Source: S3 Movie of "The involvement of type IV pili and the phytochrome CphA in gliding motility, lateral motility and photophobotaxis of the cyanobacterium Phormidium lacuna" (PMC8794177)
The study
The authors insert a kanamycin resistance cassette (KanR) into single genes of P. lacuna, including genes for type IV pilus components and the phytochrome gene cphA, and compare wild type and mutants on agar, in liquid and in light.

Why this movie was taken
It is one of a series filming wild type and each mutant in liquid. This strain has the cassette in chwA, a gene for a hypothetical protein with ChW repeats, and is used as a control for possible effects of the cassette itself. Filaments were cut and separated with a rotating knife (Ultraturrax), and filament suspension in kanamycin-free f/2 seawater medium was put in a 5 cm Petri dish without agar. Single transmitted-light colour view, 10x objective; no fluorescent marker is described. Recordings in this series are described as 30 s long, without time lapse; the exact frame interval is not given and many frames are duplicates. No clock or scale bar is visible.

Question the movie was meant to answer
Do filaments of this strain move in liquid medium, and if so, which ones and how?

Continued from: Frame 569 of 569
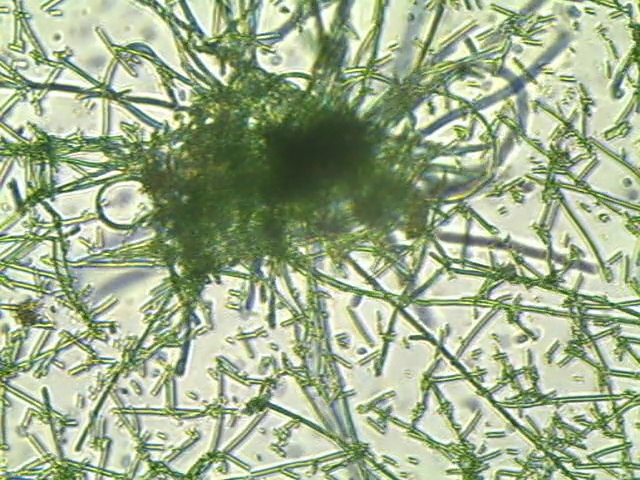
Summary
*Phormidium lacuna* filaments are chains of cells that glide along their long axis on agar (PMC7292380); in related species type IV pili pull them (PMC12288463). Here long filaments held in a clump swing, bend and reverse, while most knife-cut pieces rest on the floor. If the recording lasts 30 s at an even frame rate, frame 173 is near 9 s, 315 near 17 s and 501 near 26 s; the true frame timing is not given. Arms on the left flank swing in opposite directions (frames 101–139). Blurred arms there then turn mainly in one sense (173–363), although a sharp filament among them dips the other way (173–245). The left and lower sides reverse by frames 417–481, and right-hand filaments turn downward from 501 to 567. One thin filament snaps over its neighbour within ten frames (306–315), as if a sticky contact gave way. Two slower movements are axial. A separate floor filament glides away from the clump by six to seven filament widths, both ends together. The lower-left filament works its tip about ten widths outward in steps.

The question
Yes, filaments of this *chwA* strain move in liquid. The clearest case is the separate filament on the floor to the lower right, which slides along its own axis at a nearly constant rate of just over one width per hundred frames (compare 63, 217, 363 and 567). Pieces beside it stay still, so neither flow nor dish drift explains it. The lower-left filament probably also slides out of the clump (1, 279, 445, 481, 567), though a shifting base could contribute. Clump arms swing and reverse, most clearly in 217–245, 315–363, 417–481 and 501–537. Most short pieces stay put. KanR itself therefore does not abolish gliding here. In the companion movies, wild-type filaments also slide along their axes. Filaments of the *pilB* mutant swing and drift with their clump, but no clear axial sliding was seen in the area compared. Swinging alone is therefore not proof of pilus traction.

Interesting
1. Clump patches turn in different senses, and the left patch reverses. Neighbouring filaments may switch their pulling direction together. Confidence is moderate for the pattern, low for the cause, because pilus-motor mutants also swing. Tracer beads would map flow; pilus mutants in equal clumps would test traction.

2. One filament glides steadily on the plain dish floor, and another emerges from the clump in steps. The floor or the pieces lying on it may give enough grip without agar. Confidence is high for the floor glider, moderate for the emerging one because its base is hidden. Labelling a few filaments and imaging through focus would separate sliding, tilt and pushing.

3. Longer filaments move while most short pieces do not. Motility may need neighbour contact or a minimum length, or cutting may have damaged the pieces. The lone glider shows that being held in the clump is not required. Confidence is high for the contrast, low for the reason. Viability staining, sorting pieces by length and placing pieces against a clump would distinguish these.

